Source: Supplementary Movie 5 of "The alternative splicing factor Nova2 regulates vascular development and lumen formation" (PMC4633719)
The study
The authors study Nova2, an RNA-binding protein that regulates alternative splicing, in cultured endothelial cells and in zebrafish embryos. In the fish, they reduce nova2 with a morpholino (an antisense oligonucleotide that blocks translation of the nova2 mRNA), injected at the one- to two-cell stage, and examine the embryos, including their blood vessels.

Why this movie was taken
It is used to check the heart in these embryos; a companion movie shows an embryo injected with control morpholino. One wild-type embryo injected with nova2 morpholino is filmed at 48 h post fertilization, dechorionated, anaesthetised with tricaine and mounted in 3% methyl-cellulose under a stereomicroscope. Single panel, ordinary light, no fluorescent marker. The view is the anterior region: the head and the ventral side of the yolk; in the companion movie the heart is described as lying just below the head. Filmed for 13 s (392 frames); the first frame is blank white. No clock or scale bar is visible in the two frames checked.

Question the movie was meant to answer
What are the size, shape and beat of the heart, and the appearance of the region around it, in an embryo injected with nova2 morpholino?

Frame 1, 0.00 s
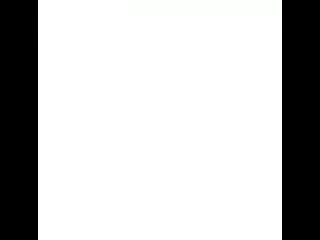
The system is the heart of a zebrafish embryo at 48 h post fertilization, together with the pericardial cavity around it, between the head and the yolk. In other work at this stage, the heart has two chambers: blood enters through the sinus venosus, the atrium contracts first, and the excitation is delayed at the atrioventricular canal before the ventricle contracts and ejects blood into the outflow tract. Looping has by then brought the chambers nearly side by side, and the wall is a thin myocardium lined by endocardium, with a beat usually between two and three per second. The pericardial space is normally narrow, and it swells with fluid when pumping, venous return or vessel integrity fails.

This embryo received nova2 morpholino, so less Nova2 protein should be available to direct alternative splicing in endothelial cells and neurons, its main known sites of action. The movie asks whether the heart's size, shape and beat, and the space around it, are altered. A defect could arise in the heart itself or follow from faulty vessels, and one morphant alone cannot exclude off-target toxicity.

The opening frame is blank, so it shows no tissue and the heart's present state is unknown.

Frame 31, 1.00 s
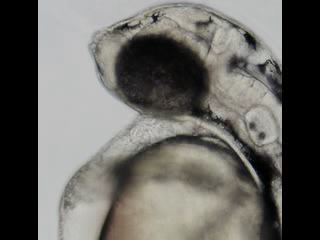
The heart is beating, and its two parts take turns. In the pale pocket between the eye and the yolk, the end under the head carries a broad arc (0.17, 0.50 and 0.66 s) that rounds up at 0.33 and 0.83 s, while a longer chamber extends from it toward the front of the yolk. From 0.83 to 0.96 s that front chamber narrows and the yolk surface beneath the heart rises; at 1.00 s the chamber is wide again, and the end under the head closes into concentric rings. This order fits an atrium squeezing blood into a ventricle that then contracts, as in other 48 h embryos (PMC3473062), so the front chamber is probably the atrium and the ring the ventricle. The two contractions start about 0.6 s apart, but a fresh picture comes only about every 0.16 s, so the rate is still rough.

A clear space of almost half an eye's width separates the skin from the front of the yolk. In the companion control the gap is only about a fifth of an eye wide and holds moving blood, so this space is probably oedema. The pigmented eye, branched melanophores and ear with two otoliths argue against severe general delay.

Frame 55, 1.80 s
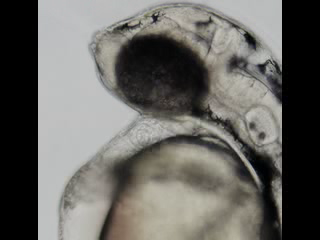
The heart relaxes, refills and starts another beat, with the probable atrium again leading. The probable ventricle is tight from 1.00 to 1.13 s, opens through nested curves and holds a broad arc until 1.63 s. The front chamber then narrows from 1.66 to 1.76 s, the yolk surface beneath it rises, and the concentric rings return at 1.80 s. The rings close as the atrium widens again, as expected if the wall thickens around a small lumen while the emptied atrium refills. The ventricle stays open for about 0.5 s, longer than its squeeze.

The atrial contractions seen so far start near 0.20, 0.83 and 1.66 s, an average of 0.73 s or about 1.4 beats per second. That is below published rates of about 2.3 per second at this stage (PMC13262856), but tricaine and a cool stage also slow the heart, so Nova2 loss cannot be blamed. The clear space around the yolk is unchanged, so any swelling predates the recording.

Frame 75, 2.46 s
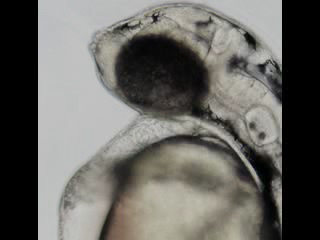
The heart relaxes, fills and begins the next contraction in the same order as the previous beat. The probable ventricle is closed into tight rings from 1.80 to 1.93 s, opens by 2.03 s and holds a broad arc to 2.26 s. From 2.29 to 2.43 s the probable atrium narrows toward the front of the yolk, while the ventricle stays wide and round; the small ring starts to reappear only at 2.46 s. The wide ventricle beside a narrowed atrium fits blood being transferred from one to the other, although the blood itself cannot be seen.

The atrial narrowing comes about 0.63 s after the previous one, and its spacing is limited by pictures that arrive about 0.16 s apart. Averaged from the first beat, the interval is still close to 0.7 s, or about 1.4 beats per second, with no dropped beat. Each visible atrial contraction has been followed by a ventricular one, so the impulse is crossing the atrioventricular canal. The clear space in front of the yolk stays unchanged.

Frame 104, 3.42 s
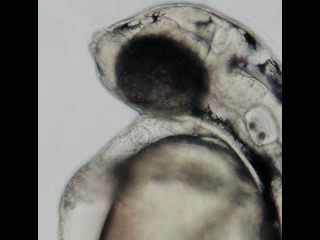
The heart finishes one contraction, refills and contracts again. The probable ventricle is closed into concentric rings from 2.46 to 2.73 s, loosens from 2.76 s and has opened into a broad arc by 2.96 s. The arc persists to 3.26 s, and a rounded ring then appears from 3.29 s and is clear at 3.42 s, with the yolk surface slightly raised beneath it. The front chamber is already wide in these pictures, so they probably caught the handover from atrium to ventricle and missed the atrial squeeze.

The two contractions lie about 1.0 s apart in the recording, longer than the earlier beats. The picture of the open heart barely changes from 2.96 to 3.26 s, as if one picture was repeated, so this probably reflects the recording and not a pause of the pacemaker. The length of relaxation and the speed of closure therefore cannot be taken from this beat.

A separate blood-coloured area on the front flank of the yolk persists and does not visibly move; it may be blood held on its way to the inflow. The clear space is unchanged.

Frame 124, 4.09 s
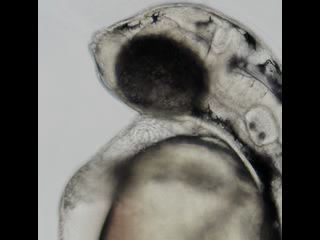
The heart relaxes, refills and starts another contraction, and the two chambers separate clearly in time. The probable ventricle is in rings to 3.59 s and opens into a broad arc from 3.62 to 3.76 s. From 3.79 to 4.06 s the probable atrium is narrowed, its wall drawn in from the skin side, and dark marks line its yolk side where the yolk surface has risen; the ventricle meanwhile is large and round. Small dense rings replace this by 4.09 s, as the yolk surface is pushed back down.

This is the order expected when the atrium contracts, distends the ventricle and is followed by ventricular contraction after an atrioventricular delay. The atrial stage lasts about 0.3 s here, but one unchanged picture fills it, so the delay itself is probably shorter. The dark marks come with the narrowing and are more likely folded or sharply edged wall than blood cells.

This contraction starts only 0.5 s after the last, which makes up for the previous 1.0 s gap; together they average 0.75 s, so the pacemaker is probably regular. The clear space in front of the yolk is unchanged.

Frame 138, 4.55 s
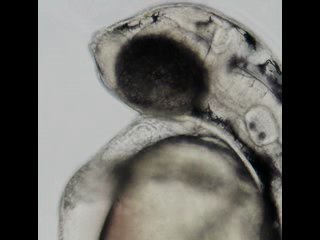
The heart completes its contraction and refills, with the two chambers filling in turn. While the probable ventricle is still in tight concentric rings from 4.09 to 4.22 s, the probable atrium is already back to its full width, so it has relaxed and can refill from the inflow while the ventricle ejects. The ventricle's inner ring then looks clearer and rounder at 4.26 and 4.32 s and gives way to the broad arc by 4.42 to 4.55 s. Opening therefore takes roughly 0.2 to 0.3 s, or two fresh pictures, as expected if the myocardium relaxes while incoming blood pushes the wall outward, although the filling itself cannot be seen.

The yolk surface under the heart moves with this cycle: it is pushed away during the rings and returns to its middle position as the ventricle opens. The heart is thus pressing on the yolk as its chambers change volume. The strong dark marks seen along the atrium just before the rings have faded, leaving only small specks at 4.16 and 4.49 s. The clear space in front of the yolk is unchanged through the beat.

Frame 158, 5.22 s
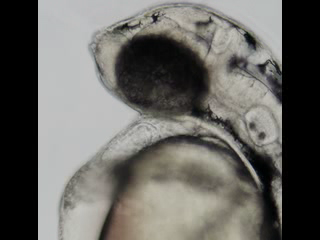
The heart completes another contraction and returns to its filled shape, led again by the probable atrium. After the broad arc at 4.55 s, the front chamber narrows from 4.59 to 4.72 s to about 70% of its relaxed width, while the ventricle is large and round. The ventricle then closes into concentric rings from 4.75 to 4.89 s, as the atrium regains its width. The ring loosens from 4.92 s, and the broad arc is back by 5.12 to 5.22 s.

Because the atrium is narrow while the ventricle is still wide, overlapping walls alone do not easily explain this stage; an atrial squeeze that tops up the ventricle fits better. The time from atrial narrowing to ventricular rings is about 0.16 s, one step between fresh pictures, so the true atrioventricular delay is only roughly known. The last tight frames from 1.13 to 4.89 s span five cycles, averaging 0.75 s, or 1.3 beats per second, without a missed contraction. The clear space in front of the yolk is unchanged.

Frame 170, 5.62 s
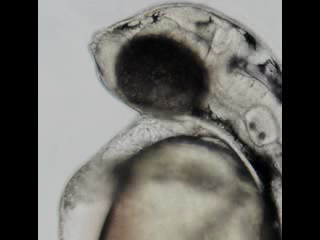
The heart contracts again, atrium before ventricle. From 5.25 to 5.35 s the probable atrium narrows, with its wall drawn in from the skin side, while the probable ventricle still shows a wide, rounded outline. The ventricle forms concentric rings from 5.39 s, by which time the atrium is wide again, and the rings are still present, though looser, at 5.62 s. The rounded stage is therefore a separate step in this beat too, lasting about as long as one fresh picture, and it supports the atrial top-up.

The ventricle stays contracted for at least 0.23 s, plausibly covering ejection and the start of relaxation, although no blood is seen leaving. The contrast also sharpens at 5.62 s, so the fine specks around the ring need not be new wall folds or blood cells. Regular pumping continues, with the clear space in front of the yolk unchanged.

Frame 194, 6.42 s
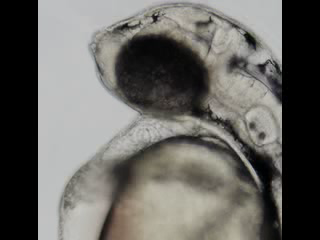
The heart relaxes, refills and contracts again with its rhythm intact. The probable ventricle keeps its loose ring to 5.72 s, opens into a broad arc that lasts to 6.02 s, and rounds up from 6.05 to 6.18 s as the yolk surface beneath the heart rises. Concentric rings follow from 6.22 s, tight at 6.28 s and still present at 6.42 s, with the yolk surface pushed back down. The atrium is only slightly drawn in at the rounded stage, so this picture probably caught the end of its squeeze as the ventricle began to contract.

The rise of the yolk surface followed by its fall keeps its place in the cycle even when the atrial narrowing is weak, which supports the same sequence in this beat. The rounded stage comes 0.8 s after the last one, within one picture of the average interval of about 0.73 s. The rings have lasted at least 0.2 s, probably including ejection and early relaxation. The clear space keeps its extent.

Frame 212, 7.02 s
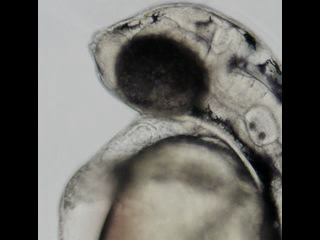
The heart finishes its contraction, relaxes and refills, and it is still relaxed at the end of the interval. The probable ventricle keeps its small rings to 6.52 s, loosens from 6.55 to 6.68 s and holds a broad arc from 6.72 to 7.02 s, with the probable atrium at full width toward the front of the yolk. The yolk surface under the heart also stays at its resting position, so neither chamber is visibly contracting yet.

The last beat's rounded stage began at 6.05 s, so at an average interval of about 0.73 s the next was due near 6.8 s. The picture of the heart is practically identical from 6.72 to 7.02 s, however, as in the gap near 3.1 s, so the recording has probably repeated a picture and hidden the start of the beat. It is weak evidence for a pause of the pacemaker. The nested curves inside the open outline may be the two faces of the wall or the overlapping atrium. The clear space in front of the yolk is unchanged.

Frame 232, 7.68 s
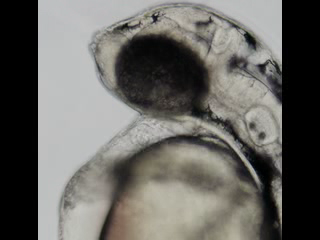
The heart goes through one full beat and starts the next, and both begin with the probable atrium. From 7.05 to 7.15 s the front chamber narrows, dark marks line its yolk side, the yolk surface rises and the ventricle is round. Concentric rings flash by at 7.18 s, the ventricle opens from 7.21 s and holds a broad outline to 7.51 s. The atrium then narrows again from 7.55 to 7.65 s, and at 7.68 s the ventricle begins to close into a small, irregular ring, nearer the yolk.

The compact shapes at 7.12 and 7.68 s are thus different phases: the first is the ventricle filled by the atrium, the second is the ventricle starting its own contraction. The two atrial contractions are 0.5 s apart, after a gap of 1.0 s since the one before. Because a repeated picture preceded them, this long-short pair probably reflects the recording; over the two intervals the average is 0.75 s, or 1.3 beats per second. A true delayed beat followed by an early one cannot be strictly excluded. The clear space is unchanged.

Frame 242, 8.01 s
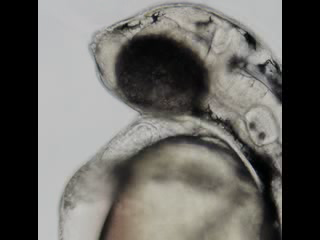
The ventricle completes its contraction and refills, following the atrial squeeze at the end of the last interval. The probable ventricle closes from an irregular ring at 7.68 s into sharp concentric rings at 7.75 to 7.81 s, while the probable atrium is already wide again and the yolk surface is pushed down. The ring then widens from 7.85 s, becomes longer nested curves by 7.95 s and opens into a broad arc at 8.01 s. Opening takes about 0.2 s, probably as the myocardium relaxes and incoming blood stretches it, though no flow is resolved.

The compact ring is therefore ventricular contraction, and the rounded shape that comes before it is the ventricle being filled. The atrium widens while the ventricle is tight, so the two chambers work in opposition, as expected of a pump with a working atrioventricular delay.

The parallel curves in the open arc may be the outer myocardium and the endocardial lining, separated by cardiac jelly, although an overlapping chamber could produce them too. The clear space in front of the yolk is unchanged.

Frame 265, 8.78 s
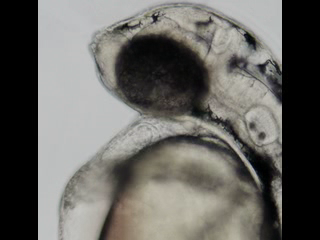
The heart completes one full beat and returns to its filled shape, again without a missed contraction. The probable ventricle keeps its broad arc from 8.01 to 8.31 s, shows a faint, rounded ring from 8.35 to 8.48 s and tight concentric rings from 8.51 s. The rings widen at 8.68 s and the long arc is back by 8.78 s. The front chamber never looks clearly narrowed in this beat, and the yolk surface does not rise. The open heart is a single unchanged picture until 8.31 s, so the atrial squeeze probably fell between pictures; a weak or absent atrial contraction cannot be told from this beat alone.

The apparent plateau and the speed of closure are set by the same gap, so they do not measure filling or conduction. The faint ring follows the onset of the previous atrial squeeze at 7.55 s by 0.8 s, close to the usual interval, so the rhythm holds near 1.4 beats per second. The clear space keeps its extent.

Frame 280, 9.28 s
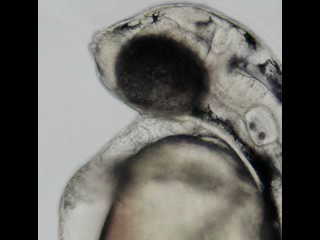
The heart holds its filled shape briefly and then starts another contraction. The probable ventricle keeps its long arc to 8.94 s, and a rounded ring with a curved line behind it replaces this from 8.98 s and persists unchanged to 9.28 s. The yolk surface beneath the heart is raised throughout, as in the stage that precedes ventricular closure in earlier beats. The atrium is no longer clearly narrowed, so this is probably the handover, with the ventricle filled and beginning to contract, and not yet the full squeeze.

The ring is a single picture held for about 0.3 s, so its duration says little about ejection time. It begins about 0.63 s after the ring of the last beat at 8.35 s, which fits a regular pacemaker given pictures 0.16 s apart. The curved line toward the back of the heart may be the outer myocardium around the lumen or the wall of an overlapping chamber. The clear space in front of the yolk does not change with this contraction.

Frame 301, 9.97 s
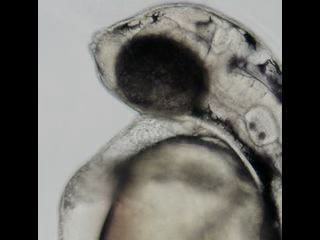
The heart finishes its contraction, refills and contracts again. The probable ventricle has its tight rings from 9.31 to 9.44 s, widens from 9.48 s and holds a broad, long arc from 9.64 to 9.78 s. From 9.81 to 9.94 s the probable atrium narrows, with dark marks along its yolk side and the yolk surface raised, while the ventricle is round and bright. Dense rings fill the ventricle by 9.97 s as the atrium widens again. This is the same atrium-then-ventricle order as in the clearest earlier beats, so the outline that shrinks at 9.84 s is mainly the atrium emptying and the ventricle rounding up, before the ventricle's own squeeze.

The tight rings at 9.38 s also show that the rounded ring before them was still short of full contraction. The atrial stage begins about 0.83 s after the previous rounded ring appeared, one picture step longer than the average, so the rate remains near 1.4 beats per second. The clear space in front of the yolk is unchanged.

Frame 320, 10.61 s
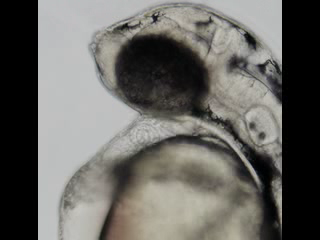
The heart finishes its contraction, refills and begins the next beat on schedule. The probable ventricle is tight at 10.07 s, loosens into nested curves by 10.17 s and is a broad arc at 10.31 and 10.41 s. From 10.44 to 10.58 s the probable atrium narrows to about three quarters of its relaxed width, the yolk surface rises beneath it and the ventricle is round. Concentric rings fill the ventricle at 10.61 s, when the yolk surface has been pushed back down. The same steps as in the previous beat return in the same order, so atrium and ventricle are still activated in a consistent sequence.

This atrial contraction begins 0.63 s after the last, within one picture of the average of about 0.74 s; the beat-to-beat variation may be largely a sampling effect. The dark lines along the heart's yolk side at 10.51 s belong to the atrial stage and may be the drawn-in wall, folded or seen edge-on. The clear space in front of the yolk is unchanged.

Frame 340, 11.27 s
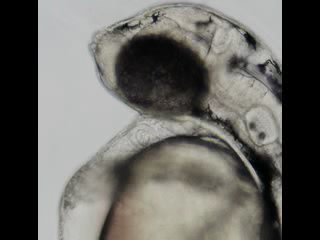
The heart finishes one contraction, refills and begins another without missing a beat. The probable ventricle is tight at 10.71 s, loosens into wider nested curves from 10.77 s and is a broad arc from 10.94 to 11.07 s. The probable atrium narrows from 11.11 to 11.24 s, leaving the ventricle wide and round at 11.17 s, and the ventricle has closed to a small ring at 11.27 s as the atrium widens. The ventricle reopens over roughly 0.2 s, as expected for gradual myocardial relaxation with filling, and its closure fits within one picture step after the atrial stage.

The tight views at 7.78, 8.51, 9.38, 10.07 and 10.71 s average 0.73 s apart, or about 1.4 beats per second. That nearly matches the 0.75 s from the first five seconds, so the pacemaker shows no clear drift. The clear space in front of the yolk keeps its extent, which fits a standing fluid volume, but its cause remains unknown.

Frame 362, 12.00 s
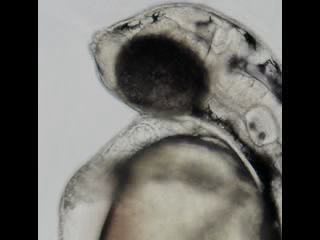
The heart completes its contraction, refills and begins the next beat with the probable atrium. The probable ventricle tightens from its small ring at 11.27 s into dense concentric rings at 11.40 s, loosens from 11.44 s and is a broad arc from 11.64 to 11.87 s. From 11.90 s the front chamber narrows slightly, with its wall drawn in from the skin side, and the yolk surface rises; at 12.00 s the ventricle is still wide and rounder. This is the atrial squeeze before ventricular closure, so the beat has started although no small ring has formed.

The atrial narrowing begins 0.8 s after the one at 11.11 s, so the rate stays near 1.4 beats per second. The unchanging arc from 11.64 to 11.87 s is one repeated picture and does not show a filling plateau. The clear space in front of the yolk is unchanged, so any fluid there does not visibly prevent the ventricle from reopening.

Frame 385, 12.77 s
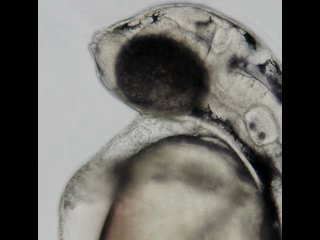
The heart contracts, refills and starts to contract once more as the recording nears its end. The probable ventricle is still wide and round at 12.00 s, as the probable atrium finishes its squeeze, and forms concentric rings from 12.07 s. The rings are dense to about 12.24 s, loosen by 12.37 s and give way to a broad arc from 12.50 to 12.67 s, with the atrium at full width. By 12.77 s the ventricle has rounded into a small ring with the yolk surface slightly raised, so the next ventricular contraction is beginning; the atrial stage before it is not clearly caught.

The rounded stages near 11.11, 11.90 and 12.74 s average about 0.8 s apart, or 1.2 beats per second, within what pictures 0.16 s apart could produce from the usual 1.4. The pacemaker and myocardium therefore work regularly with nova2 reduced, and the impulse still passes from atrium to ventricle, but ejected blood is not resolved. The clear space in front of the yolk keeps its extent.

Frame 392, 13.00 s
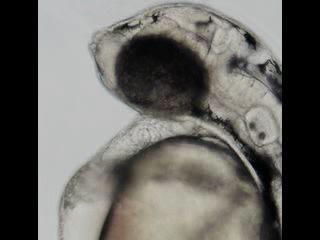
The heart stays contracted to the end of the recording. The probable ventricle sharpens from a small ring at 12.77 s into a clear double ring at 12.80 and 12.83 s. Several nested curves surround its centre from 12.87 to 13.00 s, when the yolk surface is pushed down as in earlier ventricular contractions, and the broad filled arc does not return. The squeeze thus lasts at least 0.23 s, though no blood is seen leaving. The added curves may be the thickened wall and its folds, or the overlapping atrium.

Over the recording, this heart kept a rhythm near 1.4 beats per second, nearly the same as in the companion control (1.36 and 1.42), so the rate gives no sign of a morpholino effect. Excitation, contraction and the atrium-to-ventricle order survive. What differs is the blood: in the control, moving cells fill the heart and the front of the yolk, and thin moving streams run through head and trunk, whereas here motion is confined to the heart and the yolk edges that move with it. A beating heart with little visible circulation fits too few circulating cells, poor output or blocked vessels. The clear space remains unchanged.

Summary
The zebrafish heart at 48 h is a small muscular pump between head and yolk. In other work, contraction starts at the inflow, passes through the atrium and is followed by rapid contraction of the ventricle (PMC3473062). In this nova2 morphant the heart beat from the first tissue frames (0.17 s) to 13.00 s, with no missed contraction detected. The same order recurred: the chamber toward the front of the yolk, probably the atrium, narrowed to 70 to 85% of its relaxed width while the probable ventricle was wide and round (for example 3.86, 4.65, 9.84 and 10.51 s); the ventricle then closed into concentric rings as the atrium widened (4.09, 4.82, 9.97 and 10.61 s) and reopened into a broad arc. The narrowing was clear in about two thirds of the beats and always came just before the rings. Beats came every 0.74 s on average, about 1.4 per second. Fresh pictures arrived only about every 0.16 s and some were repeated, so the unequal intervals (1.0 and 0.5 s near 3 and 7 s) and the exact speed of closure are not reliable. Ejection and blood flow were not resolved. The wide clear space in front of the yolk did not change, so whatever produced it predates the recording.

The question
The movie answers partly, and the companion control helps. The heart is a pale, slender body in the pocket between eye and yolk, with the probable ventricle under the head and the probable atrium stretching toward the front of the yolk. Its rate, 1.36 per second, is almost that of the control embryo (1.42). Both are slower than published rates of about 2.3 per second at 48 h (PMC13262856, PMC2291041), so shared filming conditions such as tricaine or temperature are the likely cause, not the morpholino. True size cannot be measured without a scale bar, and looping is not clear. The region around the heart does differ: the gap between skin and yolk front is about 0.45 eye widths here (4.09, 7.02 and 13.00 s shown), against about 0.2 in the control, where it is filled with moving blood. This probably is oedema. One embryo of each kind cannot show that Nova2 loss is the cause; that needs several morphants.

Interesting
First, the heart beats in order but little blood seems to circulate. In the control, moving blood speckles the heart, flows along the front of the yolk and runs as thin streams through head and trunk. Here the heart is pale, no such streams are seen, and the blood-coloured patch on the yolk's front flank does not visibly move. Blood may be held on the yolk because vessels are closed or output is weak, though focus differs between the two embryos. My confidence is moderate. High-speed imaging of gata1:dsRed embryos, with kdrl:GFP to show open lumens, would test it.

Second, the clear space keeps its extent while both chambers contract and refill, so the fluid does not visibly stop the pump. I am fairly sure of this, less of the cause. Tracer injected into the blood would test vessel leakage, while tnnt2a morphants would show what pump failure alone produces.

Third, the yolk surface under the heart rises as the atrium narrows and is pushed back as the ventricle closes and the atrium refills. It may passively follow the atrial wall; I am fairly sure of the motion, less of the mechanism. Light-sheet imaging with myl7 and kdrl reporters would measure both chamber volumes, and nova2 mRNA rescue or mutants would test specificity.

